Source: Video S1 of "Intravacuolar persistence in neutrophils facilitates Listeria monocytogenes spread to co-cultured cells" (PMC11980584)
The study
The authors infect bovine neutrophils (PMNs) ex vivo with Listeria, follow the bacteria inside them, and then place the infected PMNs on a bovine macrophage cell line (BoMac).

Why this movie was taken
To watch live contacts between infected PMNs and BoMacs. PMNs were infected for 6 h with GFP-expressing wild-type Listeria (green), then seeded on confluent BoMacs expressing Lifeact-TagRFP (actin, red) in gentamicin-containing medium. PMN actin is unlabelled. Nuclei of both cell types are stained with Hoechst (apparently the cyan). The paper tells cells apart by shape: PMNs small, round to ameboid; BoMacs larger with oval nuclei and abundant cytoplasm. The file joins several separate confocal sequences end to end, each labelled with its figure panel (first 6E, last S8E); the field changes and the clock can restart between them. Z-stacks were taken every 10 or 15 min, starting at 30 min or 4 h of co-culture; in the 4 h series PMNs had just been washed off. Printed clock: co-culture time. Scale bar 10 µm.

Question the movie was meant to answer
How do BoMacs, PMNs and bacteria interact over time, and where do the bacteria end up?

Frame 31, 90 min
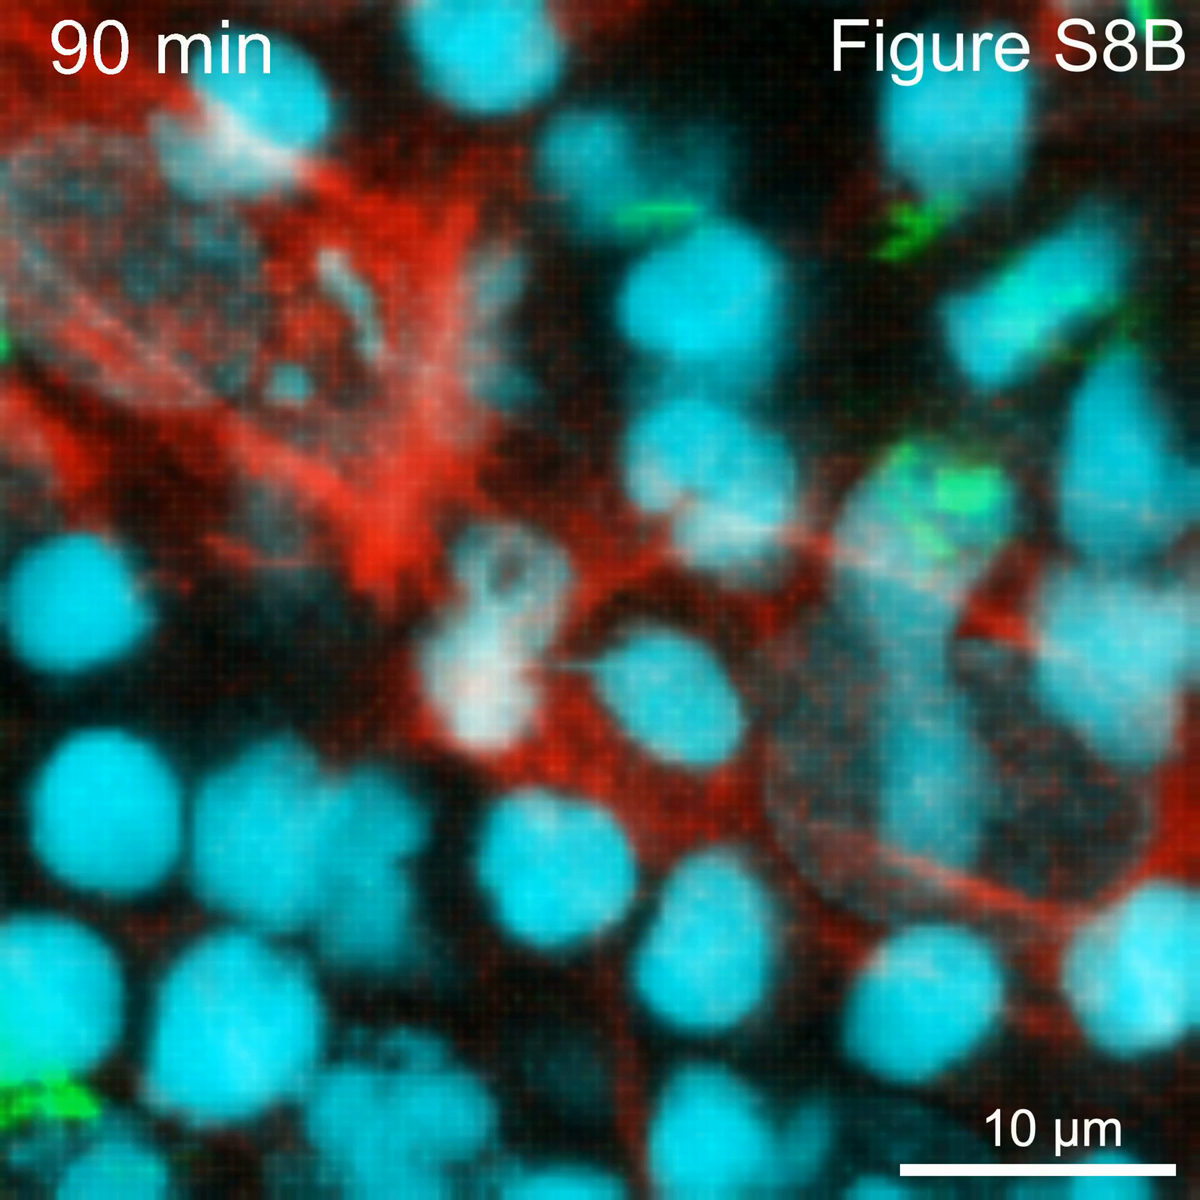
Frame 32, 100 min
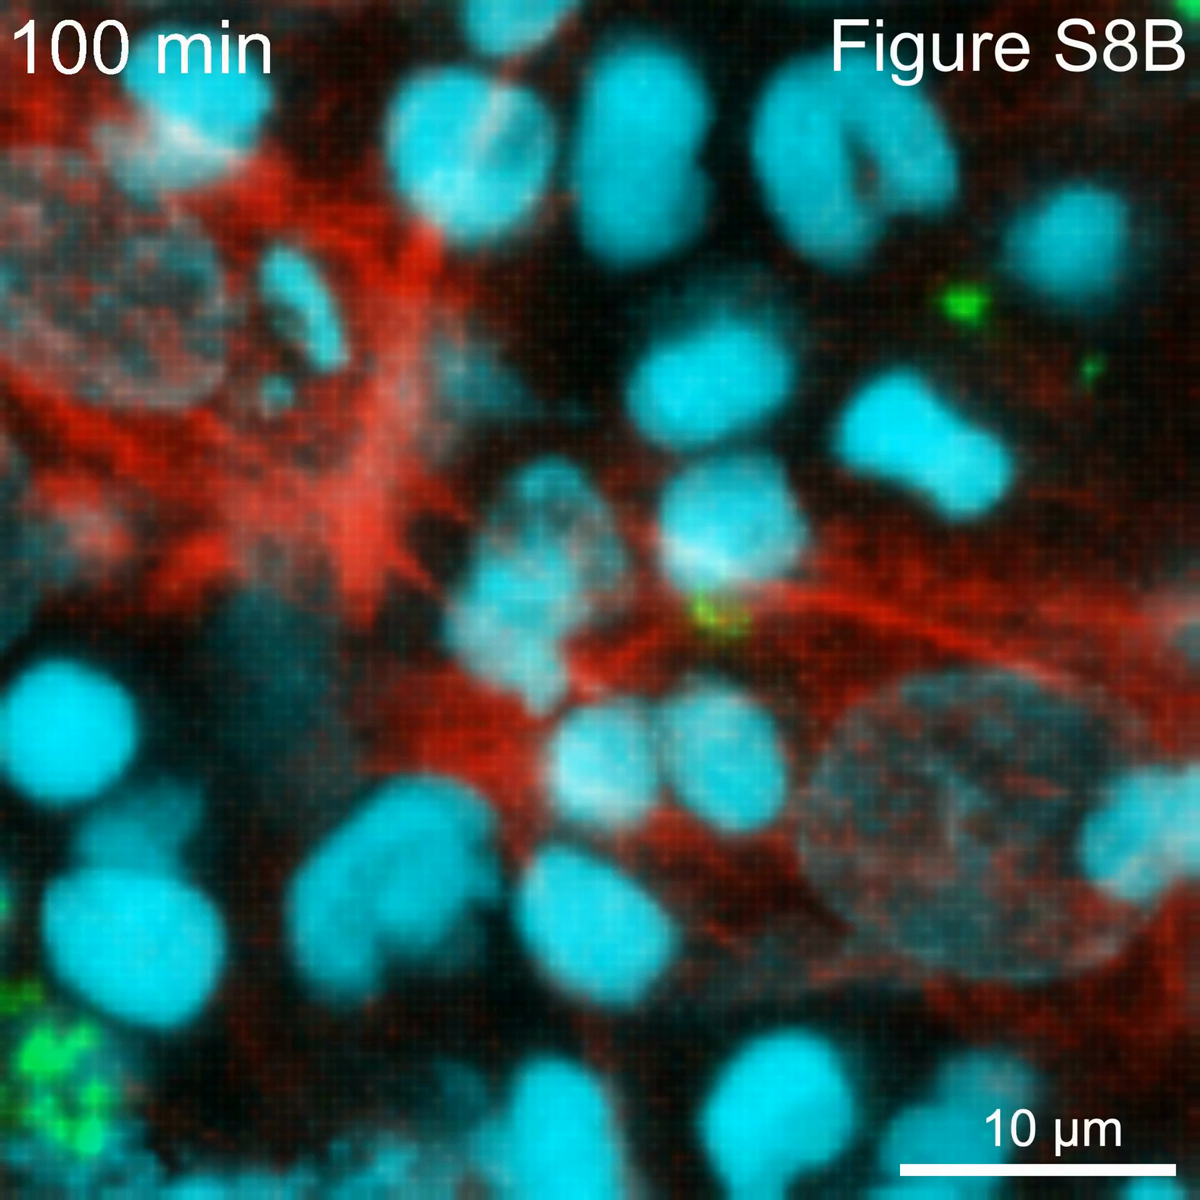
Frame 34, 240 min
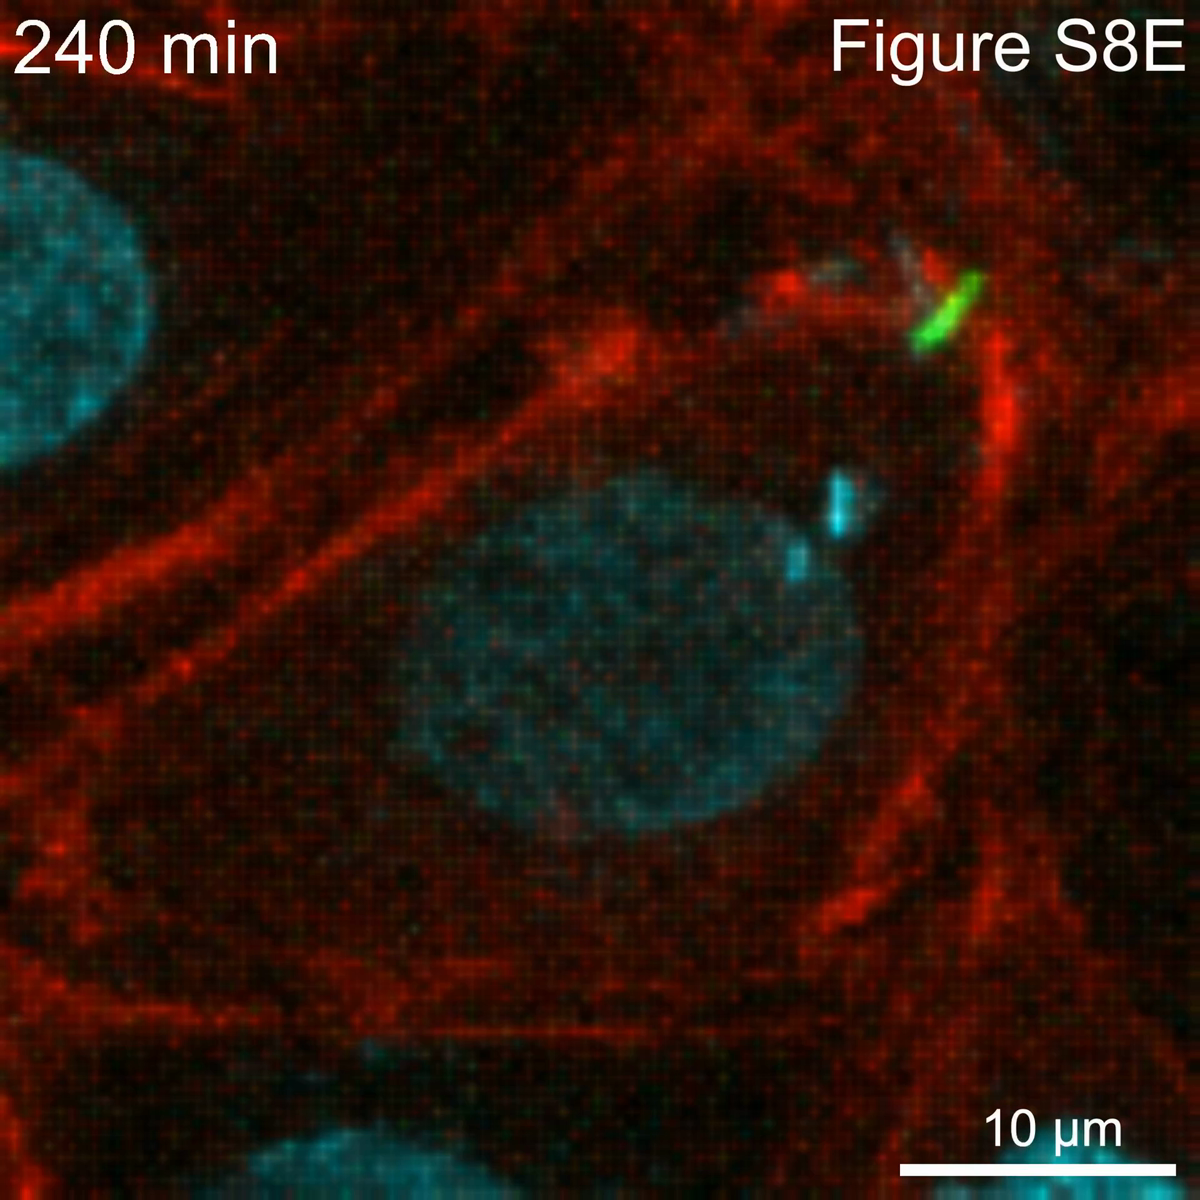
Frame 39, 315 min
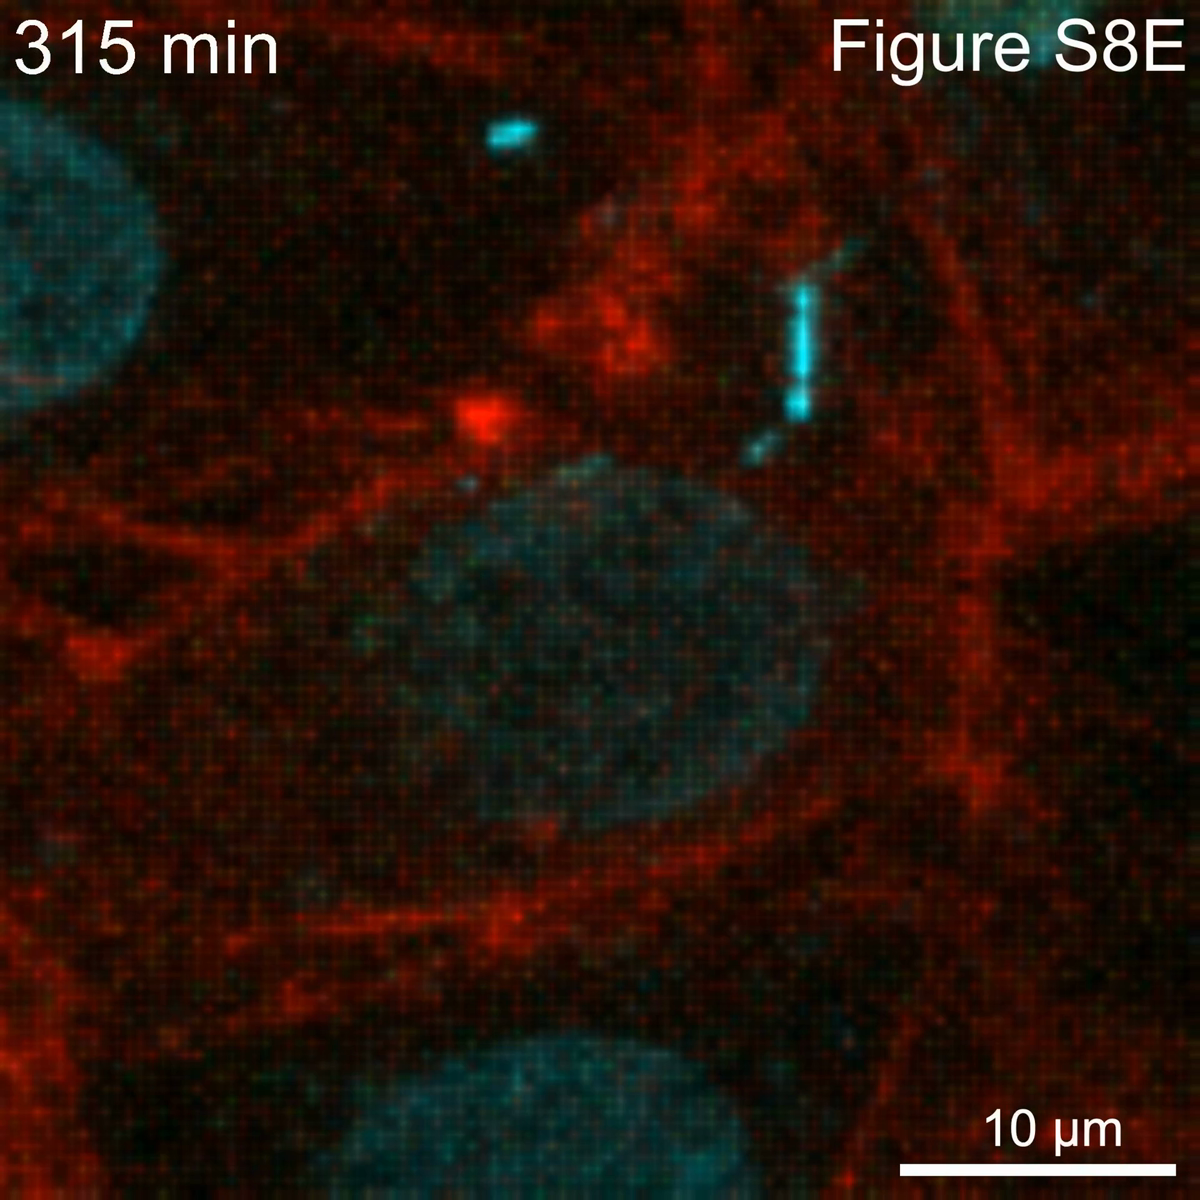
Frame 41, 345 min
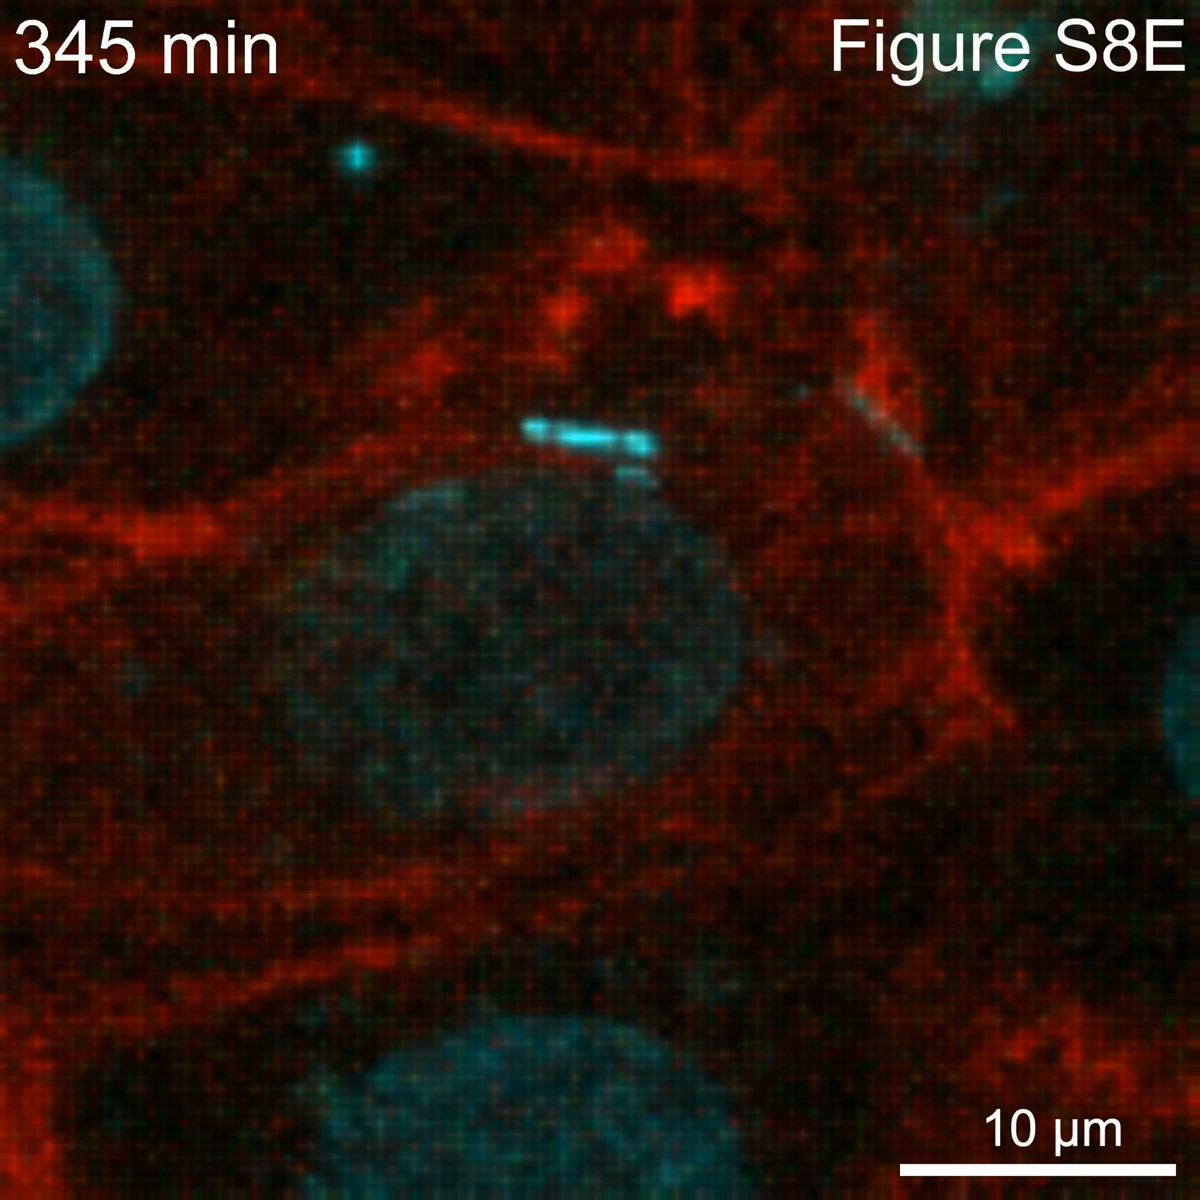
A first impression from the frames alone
A Listeria rod appears to switch from GFP-positive, Hoechst-dim to GFP-negative, Hoechst-bright within one 15 min interval, then moves to the nuclear edge. Seen: a GFP rod about 4.3 µm long is present at 270 and 285 min. At 300 min no GFP rod remains, and a rod of similar length, much brighter in Hoechst, lies a few micrometres closer to the nucleus. It then turns and settles against the nuclear edge by 345 min, with bright beads along its length. Inference: envelope failure would both lose GFP and admit dye, so the two signals could time death of a single bacterium inside a living macrophage. The beads could be several condensed nucleoids in an undivided chain. Identity across the gap is inferred from length and place, and enclosure in a phagosome is not shown.

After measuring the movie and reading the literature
Swallowed Listeria loses green as DNA dye brightens
In one recorded event, within a single 15-minute interval as a macrophage takes up a Listeria rod, its green signal vanishes and a rod of similar size with about four times more DNA-dye signal appears in its place; whether the bacterium died was not tested.

What is missing comes first: this is one event, and death, acidity and membrane leak were not measured.

A macrophage wraps a lone green Listeria rod in actin at 270 min of co-culture. At 285 min it is still green. At 300 min no green bacterium remains anywhere in the projected field, and a rod of similar length, bright in the DNA dye Hoechst, lies nearby. GFP is flat for 45 min and then absent. Hoechst rises 4.6-fold in fitted masks and 4.3-fold in one fixed box used for both channels, while the host nucleus slightly dims. Length is 4.5 µm before and 4.6-4.8 µm after. So the first reader's observation holds.

Is it the same bacterium? Probably, at about 80-85%. Two fainter Hoechst-stained bacteria present at 285 min have matches at 300 min, so they did not supply the bright rod. But sampling is every 15 min, images are projections, and another bright object enters at 315 min. The path is not a simple approach: the rod overlaps the nucleus at 300 min, lies 3 µm away at 315 and returns by 345.

What does it mean? The source paper reports this event as internalisation with GFP loss and attributes it to acid. The same laboratory showed, over 24 h, that this strain's GFP vanishes at pH 5 and recovers at neutral pH. GFP loss therefore does not time death. The Hoechst gain is the part not described in the passages I read. Acid should dim DNA-bound Hoechst, so a second change is likely: lost efflux, lost membrane energy or a leaky envelope. Supporting data come from other bacteria. Two measurements limit this. Resident GFP-negative bacteria vary about two-fold in Hoechst with no GFP change, so part of the step may be optical. And in Figure 6F the GFP-negative rod is only 1.2 to 2.0 times brighter than its GFP-positive neighbour, with no visible switch.

I put quenching plus lost efflux or barrier at 55%, identity swap 18%, rupture alone 15%. The GFP half is in the paper; the paired Hoechst jump, seen once, is a modest addition to known dye and quenching behaviour. Minute-scale stacks with a pH reporter and an impermeant dye would decide.

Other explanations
1. Envelope rupture alone, GFP leaking and dye entering, so the moment times death: about 15%. For: simultaneity; no GFP recovery by 345 min. Against: in serum-treated E. coli small DNA dyes enter while cytosolic GFP stays (a Gram-negative, so only indirect); acid quenching is demonstrated in this strain. Rod length persists for 45 min, which does not exclude rupture.
2. Identity swap or rod leaving the z-range: about 18%. For: 15 min gap, projections, a new bright object entering at 315 min. Against: similar length, resident bacteria matched two to two, no GFP object anywhere in the projected field after 285 min.
3. Acid quenching only, Hoechst step due to projection or display: about 7%. For: two-fold drift in resident bacteria. Against: the step is over four-fold, lasts four frames, and the nucleus dims.
4. Hoechst masked while GFP is present (energy transfer or channel handling): about 5%. For: spectra overlap (established knowledge). Against: dim rods with almost no GFP stay Hoechst-dim (peak B 49, 56; G-B 14, 17; 330, 345 min). It is not shown that these are inside the cell, alive, or one tracked rod.

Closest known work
Nearest: PMC12170700 (opened in passages), same laboratory and strain in bovine macrophages: GFP quenched in LysoTracker-positive vacuoles, reversible at neutral pH. Left as new: the Hoechst increase paired with GFP loss in one tracked rod.
PMC11980584 (source, opened in passages): same event, GFP loss only.
PMC7674423 (opened in passages): Hoechst in Lactococcus depends on pH and efflux; no host cell.
PMC9361545 (opened in passages): heat-killed E. coli accumulates maximal Hoechst; population assay.
PMC6376327 (opened in passages): cytosolic GFP and DNA dye together in E. coli under complement; dye enters while GFP stays.
PMC6737244 (opened in passages): single-cell SYTOX gain under antimicrobial peptide, no host.
PMC10478088 (opened in passages): live single GFP-Listeria in macrophages with disappearance as an outcome; no DNA dye in passages read.
PMC9900177 (search abstract only, not opened): S. aureus GFP quenching against a stable second marker in neutrophils.

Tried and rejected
Bleaching: GFP flat for 45 min, then absent from the whole field. Mask bias: fixed box gives the same step, 4.3-fold. Global gain or dye uptake: nucleus dims. Saturation: at most 4%. Resident Hoechst-bright bacteria becoming the rod: two remain at 300 min, though their individual tracks are inferred.
Came out against or weak: one-way approach to nucleus; stable Hoechst in residents; 6F repeat: the GFP-negative rod exceeds the GFP-positive neighbour in local Hoechst by only 1.2, 1.8 and 2.0-fold at 60, 70, 80 min (49/41, 53/29, 63/31), and its precursor cannot be followed. Thresholding in 6F missed most bacteria over nuclei, so no population count is given. Searches for the same double switch in a phagocyte found none (titles and abstracts only).

